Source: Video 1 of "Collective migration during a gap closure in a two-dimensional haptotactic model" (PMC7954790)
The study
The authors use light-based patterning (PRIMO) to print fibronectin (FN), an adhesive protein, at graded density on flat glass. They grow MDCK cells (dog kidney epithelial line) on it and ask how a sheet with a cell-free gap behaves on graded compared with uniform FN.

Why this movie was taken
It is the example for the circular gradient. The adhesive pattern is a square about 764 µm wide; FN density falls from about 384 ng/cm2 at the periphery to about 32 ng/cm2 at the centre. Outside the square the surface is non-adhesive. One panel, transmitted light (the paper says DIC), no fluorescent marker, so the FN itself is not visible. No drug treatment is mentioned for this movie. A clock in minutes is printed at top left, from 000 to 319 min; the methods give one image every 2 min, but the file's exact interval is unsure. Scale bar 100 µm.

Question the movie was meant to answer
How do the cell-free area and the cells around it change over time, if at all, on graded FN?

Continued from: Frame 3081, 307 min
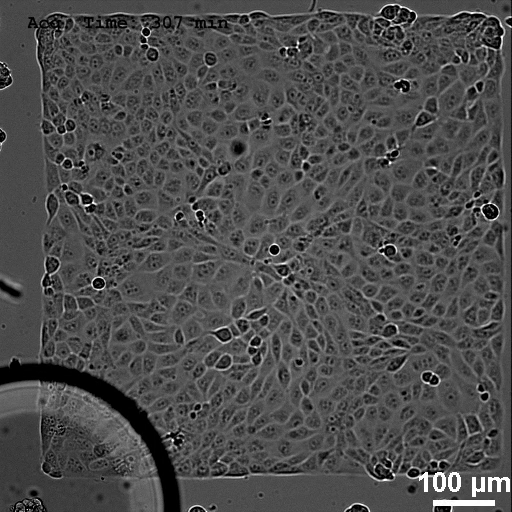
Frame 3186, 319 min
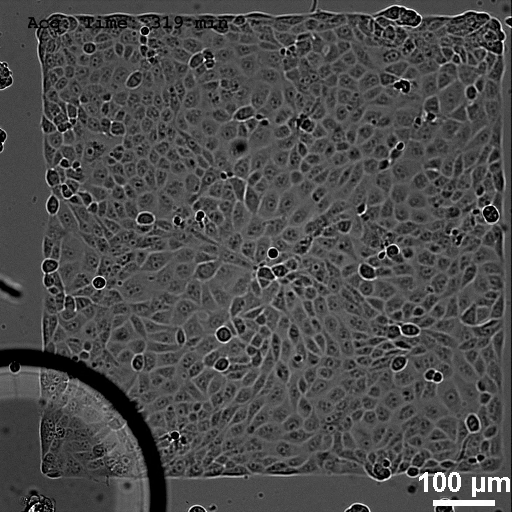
The sheet stays closed at its centre, as far as this contrast can show. Two compact, thick-edged cells sit side by side where the opposing tips met, from about 313 min, and no bare patch reopens. They are not new daughters: one is the polygon seen at 307 min, and the other is its flat neighbour, which contracts in place from about 309 min, perhaps to enter mitosis. Cells around them still point inward, so the sheet keeps the alignment of its convergence.

Mitotic entry continues: the two thick-edged cells below the centre become smoothly rounded, which favours mitosis over lost contacts. Others newly round up to the left and right, while the pair near the bubble respreads. Cells inside the bubble's rim remain attached as it shifts up and left.

Overall, a lobed gap of about 30,000 µm² closed over about 4.6 hours, equivalent to its mean radius shrinking by roughly 20 µm per hour. Sparse fibronectin therefore did not prevent closure, but this movie alone cannot show whether the gradient changed its speed.

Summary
MDCK cells grip fibronectin through integrins and each other through cadherin junctions, so a moving edge can pull on the sheet behind it. At 000 min a lobed gap of about 30,000 µm², nearly 300 µm across including its right-hand inlet, lay over the sparsest fibronectin. By 030 min the lower margin had filled much of a notch and sent out a pointed front, while the smooth upper arcs barely moved, possibly under cable tension. Cells had almost cut off the inlet by 072 min, and it was gone by 129 min; this separation caused much of the apparent width loss to about 165 µm by 087 min. The main gap narrowed to about 115 µm at 209 min and a slit at 249 min, with no clear bare patch by 277 min, so its mean radius shrank by about 20 µm per hour. Divisions occurred throughout, including at the free edge near 102 and 191 min and at the centre near 271 min, and many cells were rounded by 319 min.

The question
The movie answers the question partly. The cell-free area shrinks unevenly and is no longer resolvable by about 277 min; frames 000, 032, 087, 249 and 319 min show the sequence. The last opening lies near the pattern centre, so sparse fibronectin did not stop closure. MDCK sheets could not close a 100 µm gap with no ligand at all [PMC4309897], so the sparse fibronectin was probably being used. Cells around the gap spread, elongated into spindles pointing inward and divided. Width seemed to fall faster after 209 min, but bare area did not: it fell by roughly 100 µm² per minute overall and no faster late than early. Near-linear area loss is also reported for other MDCK gaps [PMC4510701]. Defocus, faint lower edges and stage drift limit measurement, and a thin residual slit cannot be excluded. In the study's companion movies, gaps about 220 µm wide closed by about 200 min on dense uniform fibronectin (about 1 µg/cm2; size assuming its unlabelled bar is 100 µm) and by about 265 min on sparse uniform fibronectin (19 ng/cm2). With one sheet each and different starting shapes, the gradient's own effect on speed is not shown.

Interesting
Smooth, concave arcs lagged while flat fronts advanced under the same nominal gradient. In other MDCK gaps concave stretches move fastest, by purse string [PMC4510701], so the lag is unexpected; local crowding or anchored ends may restrain the arcs. I am moderately sure of the difference, less of its cause. Live actin and myosin imaging, laser cuts of the arcs, and separate Rac and ROCK inhibition would test it.

Rounded cells seem more numerous at 319 min than at 000 min, and many became pairs, often with blebs that mimic dying cells. Around 187 to 229 min, rounding and dividing cells left small openings that soon resealed. In other epithelia stretch promotes division [PMC12571905]; partial synchrony or imaging stress could contribute too. I am fairly sure of the divisions, but the rise is uncounted. FUCCI reporters, counts by radius and time, and division blockade would help.

Cells still point toward the centre like spokes at 319 min, some 40 min after apparent closure. Tension may outlast the gap, or shapes may simply relax slowly. I am confident of the alignment, unsure of tension. Traction force microscopy and central laser ablation would distinguish these.

